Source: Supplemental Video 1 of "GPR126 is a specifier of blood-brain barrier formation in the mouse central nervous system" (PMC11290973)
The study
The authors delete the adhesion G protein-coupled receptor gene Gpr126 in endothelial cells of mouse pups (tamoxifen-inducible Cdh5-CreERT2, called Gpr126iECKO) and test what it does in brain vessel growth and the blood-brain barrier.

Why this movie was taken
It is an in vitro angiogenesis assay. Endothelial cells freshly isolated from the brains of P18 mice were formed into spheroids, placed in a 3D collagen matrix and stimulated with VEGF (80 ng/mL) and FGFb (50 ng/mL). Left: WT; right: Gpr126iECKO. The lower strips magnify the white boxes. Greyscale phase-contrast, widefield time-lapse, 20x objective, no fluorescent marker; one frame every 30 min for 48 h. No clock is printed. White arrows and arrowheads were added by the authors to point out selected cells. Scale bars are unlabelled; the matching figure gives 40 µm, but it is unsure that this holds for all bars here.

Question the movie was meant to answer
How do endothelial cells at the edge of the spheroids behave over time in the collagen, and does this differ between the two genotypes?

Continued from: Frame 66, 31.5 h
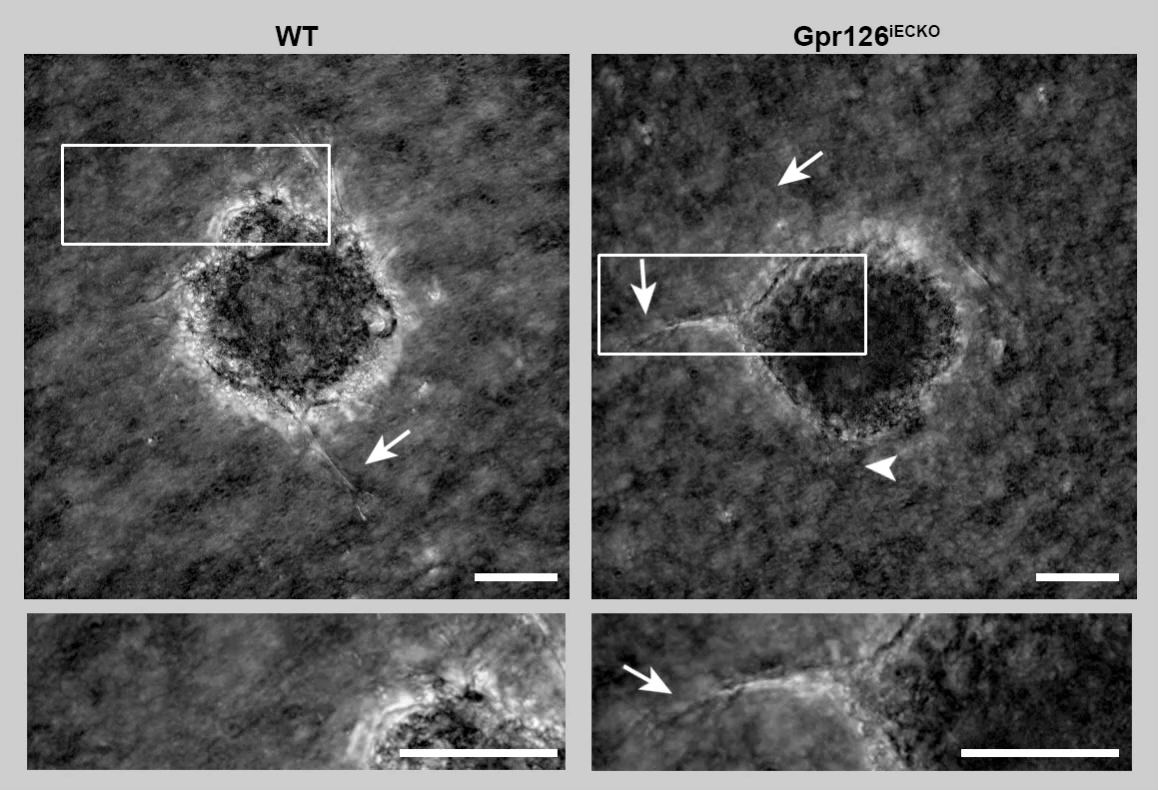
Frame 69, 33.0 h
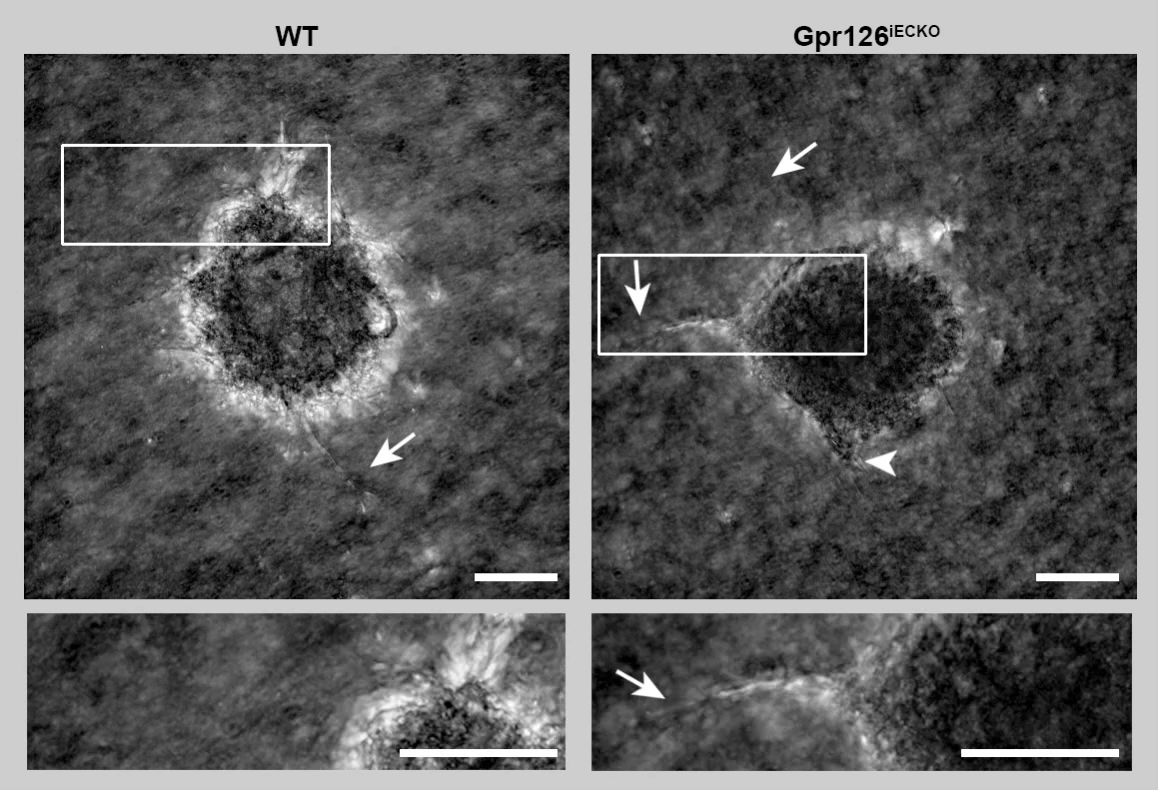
WT cells at the upper pole are now invading as a broad front rather than as a single thread. Processes fan out there by 32.0 h, then thicken and lengthen into a dense brush by 33.0 h, with a fine spike leading. Several neighbouring cells probably extend together, though one cell with many protrusions, or collagen fibres drawn taut by traction, could add to the fan. The straight spikes beside it thin at 32.5 h and are gone by 33.0 h, so they had not anchored firmly. The main WT leader holds its length but thins.

In the Gpr126iECKO spheroid, the lower pole re-engages the matrix. The margin sharpens from 32.0 h and by 33.0 h forms a dark cone toward the arrowhead, broad enough to suggest that cells are being drawn out together while still attached. At the upper right the rod-shaped cell contracts into a bright, compact body by 32.0 h, back where it was some five hours earlier, and from 32.5 h throws out spikes. This is most simply one cell shortening and re-spreading, not one cell lost and another emerging. The left leader's faint outer thread keeps its reach, so it is holding rather than withdrawing.

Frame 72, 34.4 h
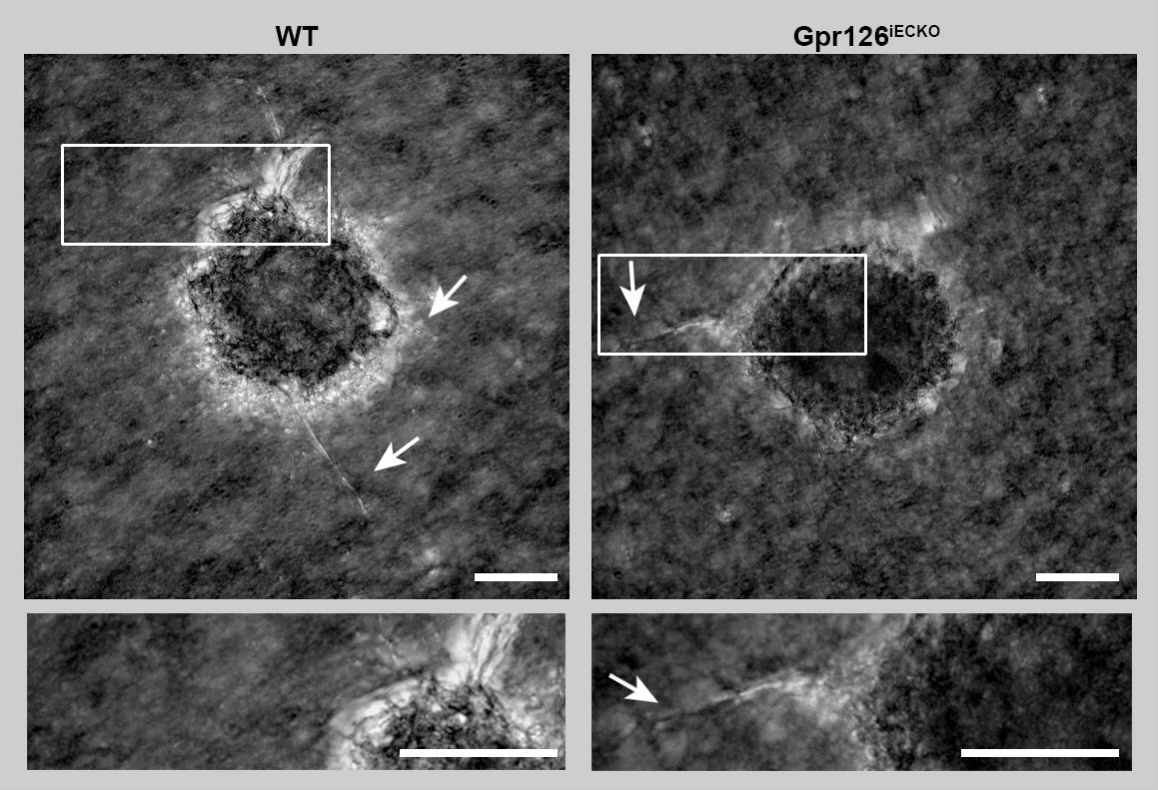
WT cells at the upper pole are organising their broad front into a sprout with a distinct leader. The brush changes little until 33.5 h. By 33.9 h a thin process reaches nearly half a scale bar beyond its earlier tip, and by 34.4 h its end bends sideways, as a tip cell following new collagen contacts might. Behind it, the fan gathers into a tighter bundle of parallel strands, probably aligned by traction, though cells and taut collagen cannot be told apart here. The lower WT leader gains little length, but its split tip resolves to one by 33.5 h and its shaft straightens, consistent with a favoured adhesion under tension.

In the Gpr126iECKO spheroid, the lower-pole cone extends a little past the arrowhead at 33.5 h, then shortens by 33.9 h and is rounded off by 34.4 h, so its re-engagement was again temporary: those cells probably lost grip and recoiled. The bright cell at the upper right begins to lift off the margin at 34.4 h. The left leader keeps its thin outer tip and stays joined to the spheroid, an anchored process that is no longer gaining ground.

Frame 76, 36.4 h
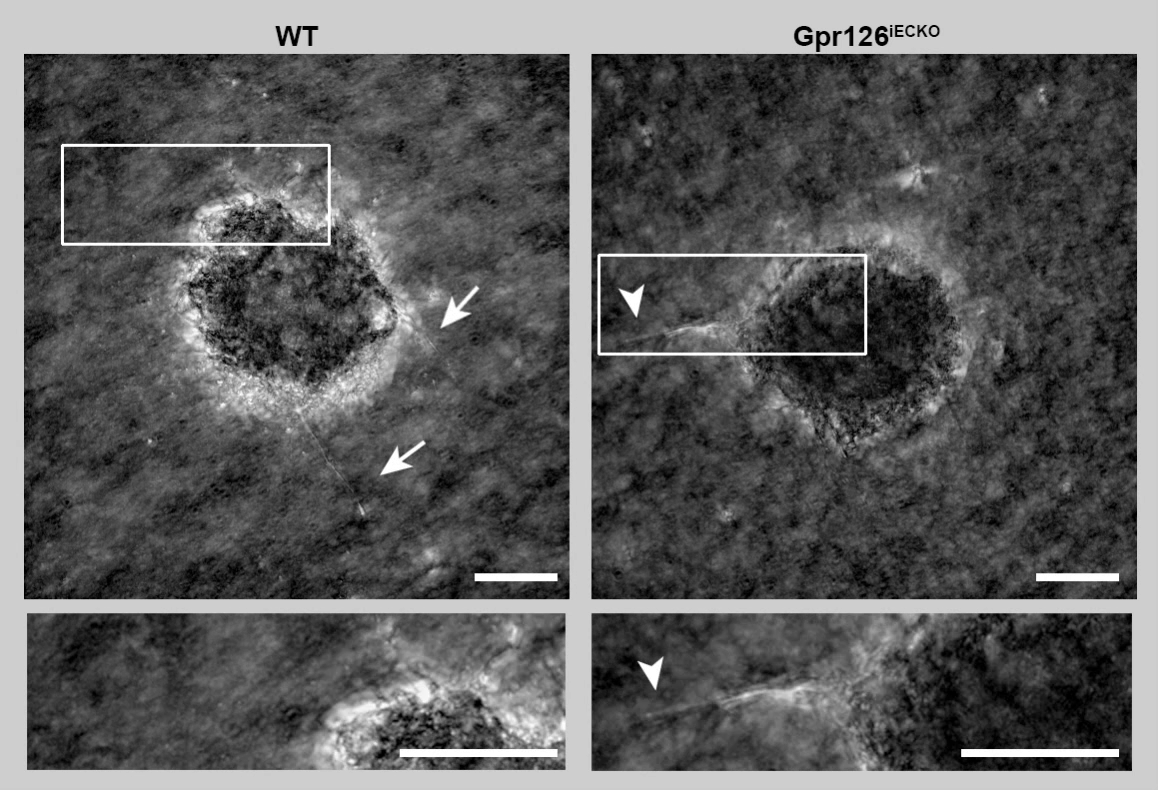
WT cells lose the upper sprout while another WT edge cell invades, so the upper front did not become a stable leader with followers. Its thin far process is lost by 34.9 h, leaving only small bright specks. The bundle behind it holds until 35.9 h, then disappears within half an hour as the margin rounds up. Such speed suggests that adhesions failed and a tensed bundle recoiled, though a shift out of focus could contribute. On the right margin, a new WT process appears by 35.4 h, lengthens by 35.9 h and is held at 36.4 h. The lower leader keeps its length, but its shaft thins and its tip brightens.

In the Gpr126iECKO spheroid, the bright upper-right cell moves outward and by 36.4 h is a star-shaped body with no visible link to the margin, about 0.8 of a scale bar from where it sat at 33.9 h. It is probably the cell that had crept along that edge since about 15 h, now migrating alone. This is the best candidate yet for lost cohesion, though an out-of-focus tether is possible. The left leader still looks joined and keeps its thin outer thread; the authors' arrow becomes an arrowhead at 35.9 h, marking this cell as retracting.

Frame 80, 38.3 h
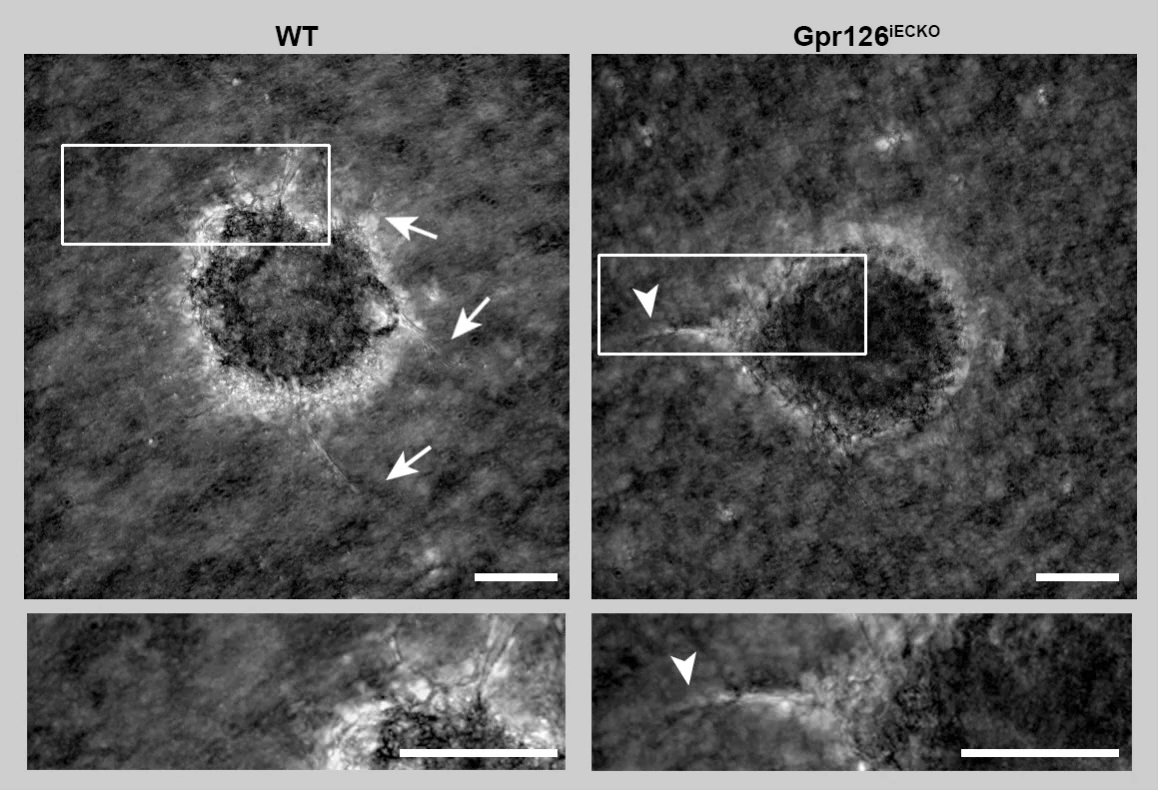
WT cells return to the upper pole, so that site cycles between collapse and renewed invasion. New processes rise there from 36.8 h, and by 38.3 h they form a tall bundle of parallel strands. Regrowth in the same place may mean the cells there stay responsive to VEGF and FGF, or reuse collagen already loosened or aligned by the earlier sprout. Short strands also appear at the upper right margin, where the authors place an arrow from 37.3 h. The right WT process persists, whereas the lower leader loses its bright tip and shortens slightly, probably by partial retraction.

In the Gpr126iECKO spheroid, the star-shaped cell travels about half a scale bar farther outward, with no visible tether. This strengthens the reading of single-cell migration. It draws in its spikes and becomes compact, perhaps moving with weaker adhesions or beginning to fail. The left leader loses its thin outer process by 37.3 h, its first clear loss of length, briefly forks and remains shorter. Its base still appears joined to the spheroid, so this is retraction toward the margin, not detachment.

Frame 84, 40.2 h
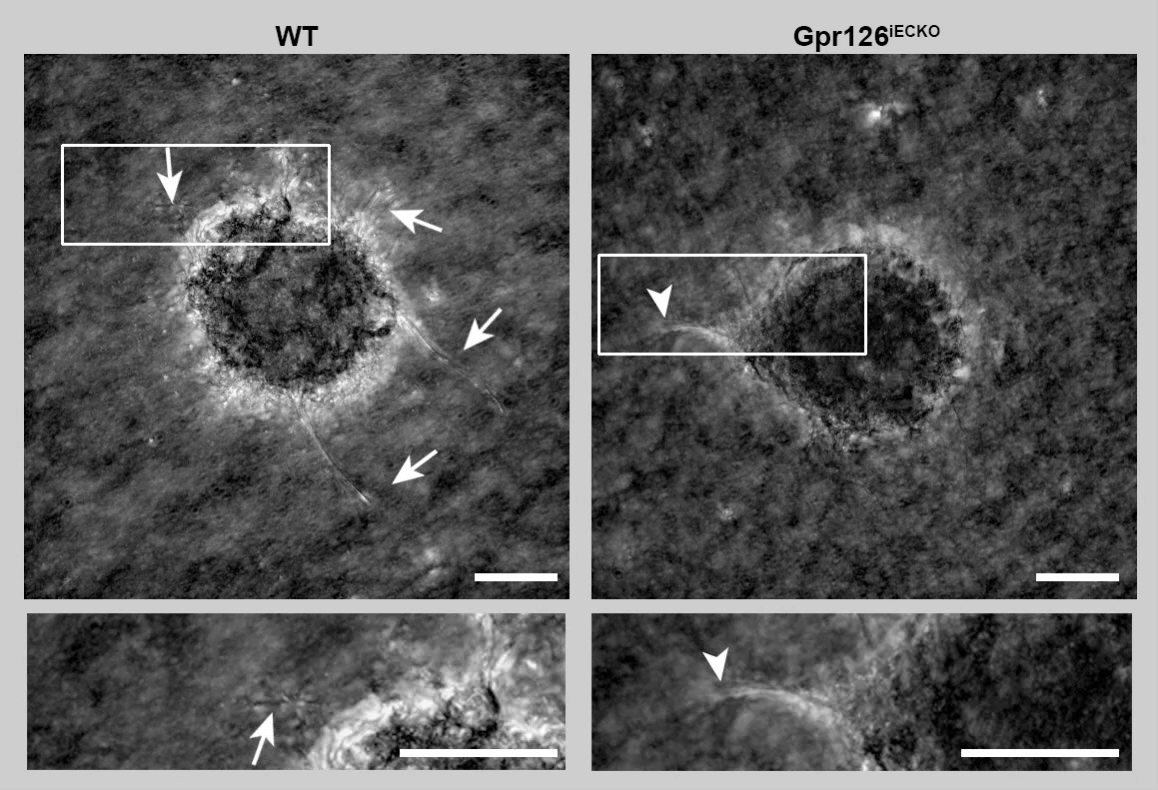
WT cells are now building their longest attached sprout so far on the right margin. Its process lengthens steadily from 38.8 h, and by 40.2 h it reaches about one and a half scale bars into the collagen. Its parallel edges run back to the spheroid, as expected of a well-anchored leader, possibly with a follower alongside. The lower leader regains its bright tip by 39.3 h and recovers length, so its shortening was temporary. At the upper left margin, a small process marked from 39.3 h becomes a spiky body by 40.2 h with no clear link to the spheroid. If that is a separated cell, single-cell escape is not exclusive to the mutant, though a thin tether could be hidden.

The Gpr126iECKO left leader shortens into a smooth arc that still joins the margin, now drawn out into a broad cone, so traction persists without advance. The lone mutant cell moves about a third of a scale bar farther outward and stays spiky, which weakens my suggestion that it was failing.

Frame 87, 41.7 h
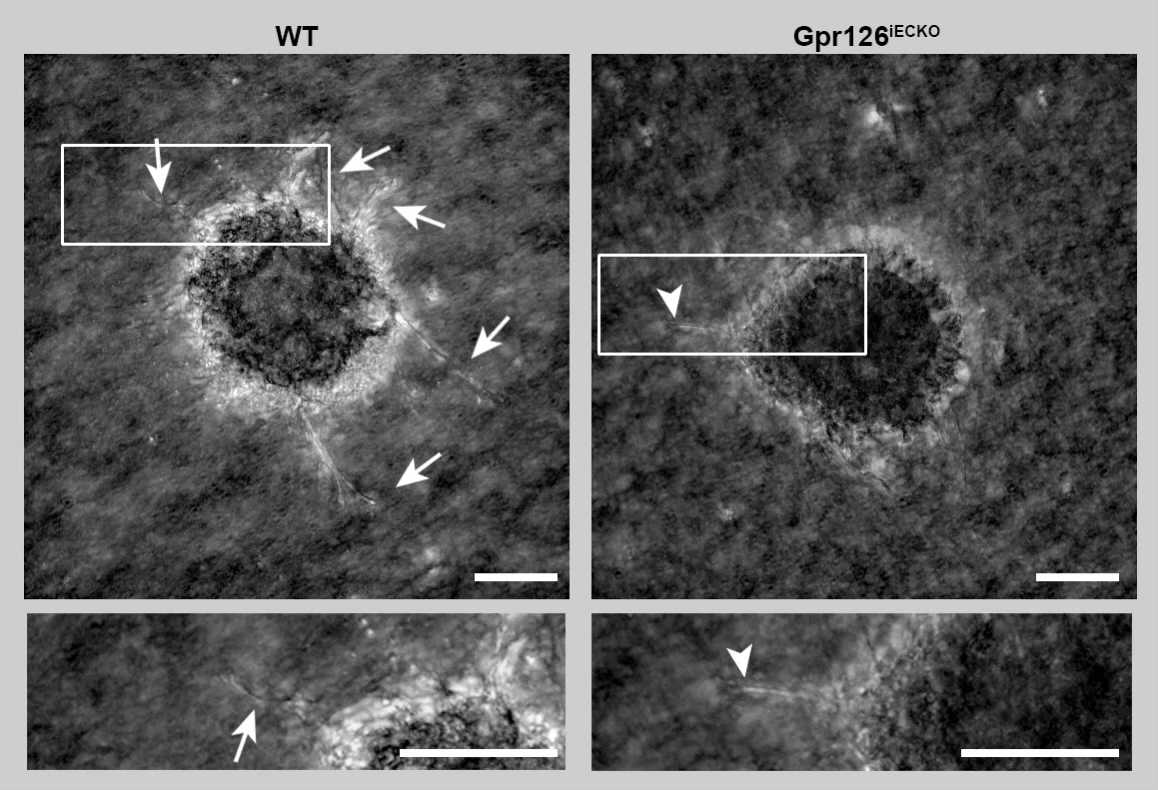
WT cells are strengthening attachment at several sites, while the main Gpr126iECKO leader is losing its broad hold on the spheroid. At the upper left WT margin, the spiky body lengthens by 41.2 h into a thin process that now reaches back toward the margin. It may therefore have been tethered all along, which weakens my suggestion of WT single-cell escape. At the upper right margin, the short strands seen since 37.3 h thicken by 41.2 h into a stout, slanted bundle, another attached front. The lower WT leader forks at 41.2 h and its shaft broadens toward the base, as if the tip is testing two contacts while a neighbour perhaps moves in behind it. The right leader shortens slightly, probably after its outermost adhesions slipped, but keeps its link. The upper bundle changes shape and remains active.

In the Gpr126iECKO spheroid, the left leader's arc straightens and thins, and the cone behind it recoils into a rounder margin. Tension there has probably dropped; the connection is now faint, but a gap is not certain. The lower pole spikes at 40.7 h, then bulges outward through 41.7 h, resuming its probing. The lone cell hardly moves.

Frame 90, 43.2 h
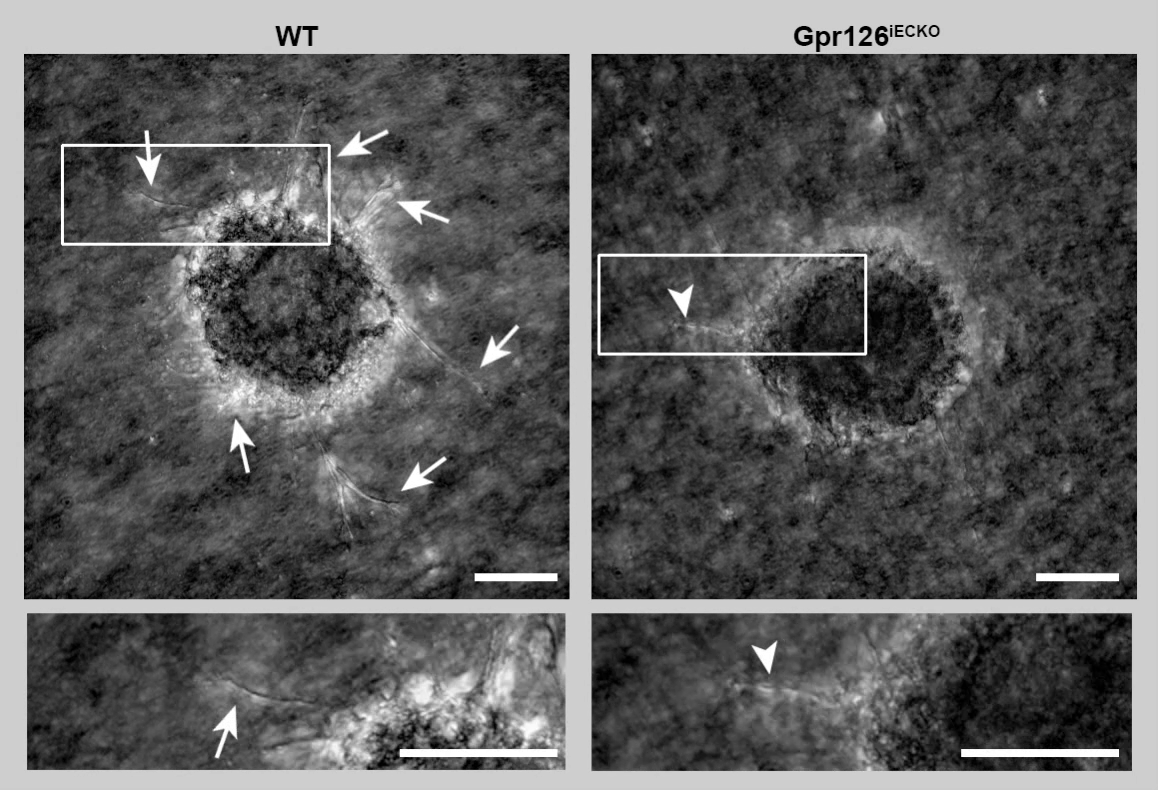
WT edge cells keep several protrusions engaged with the collagen, but the lower leader may be starting to outrun its followers. Both its branches lengthen by 42.7 h; by 43.2 h its bright, fan-like body lies farther out and the link to the margin is thin and faint. The cell body is probably being pulled toward its forward adhesions, though a link out of focus could look the same. The upper-left process is a continuous thread to the margin by 42.7 h, so the earlier "spiky body" there was most likely tethered. The right leader loses some outer length but keeps its base, and straight strands sharpen at the upper right.

In the Gpr126iECKO spheroid, the lower pole extends a long brush at 42.2 h, recoils to a rounded bulge by 42.7 h and is nearly flat by 43.2 h, another failed anchorage. The left leader shortens toward the spheroid, yet its link looks clearer, which weakens my suggestion of lost hold. The lone cell dims only a little and stays where it has been since about 40 h, so its outward migration has paused.

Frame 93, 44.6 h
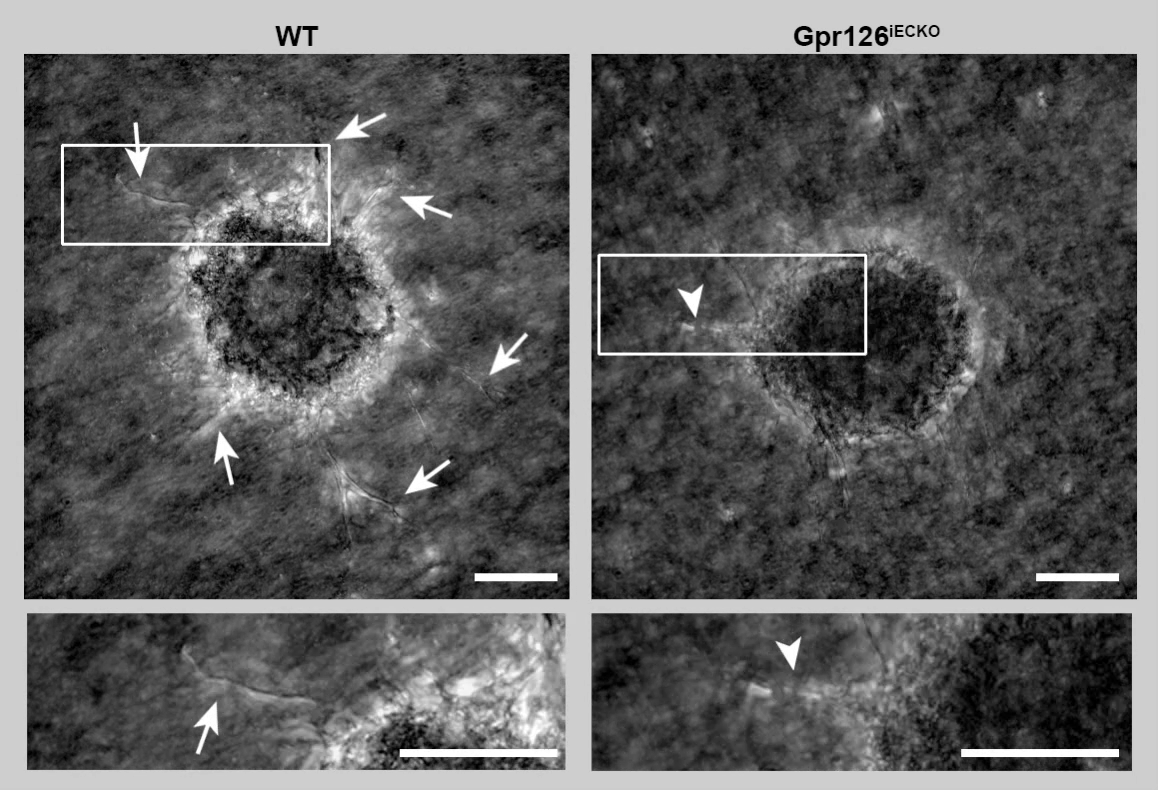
WT edge cells keep exploring on several fronts, and a new strong one emerges at the upper margin, beside the site that collapsed earlier. There a dark, straight strand seen faintly since about 42 h becomes a distinct sprout by 44.1 h and by 44.6 h stands more than a scale bar out of the margin, as expected of an anchored leader. The right leader is less secure: its process is continuous at 43.6 h, but from 44.1 h the middle is faint and broken while the tip stays in place, as if forward adhesions hold while the trailing link thins; loss of focus could look the same. The upper-left leader lengthens and by 44.6 h turns sharply at its tip, probably following new collagen contacts. A broad bundle grows from the lower-left margin, and a fine new spike appears between the right and lower leaders from 44.1 h. The lower leader barely advances, and its thin link remains visible, which weakens my suggestion that it was outrunning its followers.

In the Gpr126iECKO spheroid, the lower pole, flat at 43.6 h, bulges by 44.1 h and extends a pointed process by 44.6 h, another cycle of re-engagement. The left leader shortens slightly, and its link looks patchier, so its attachment is uncertain again.

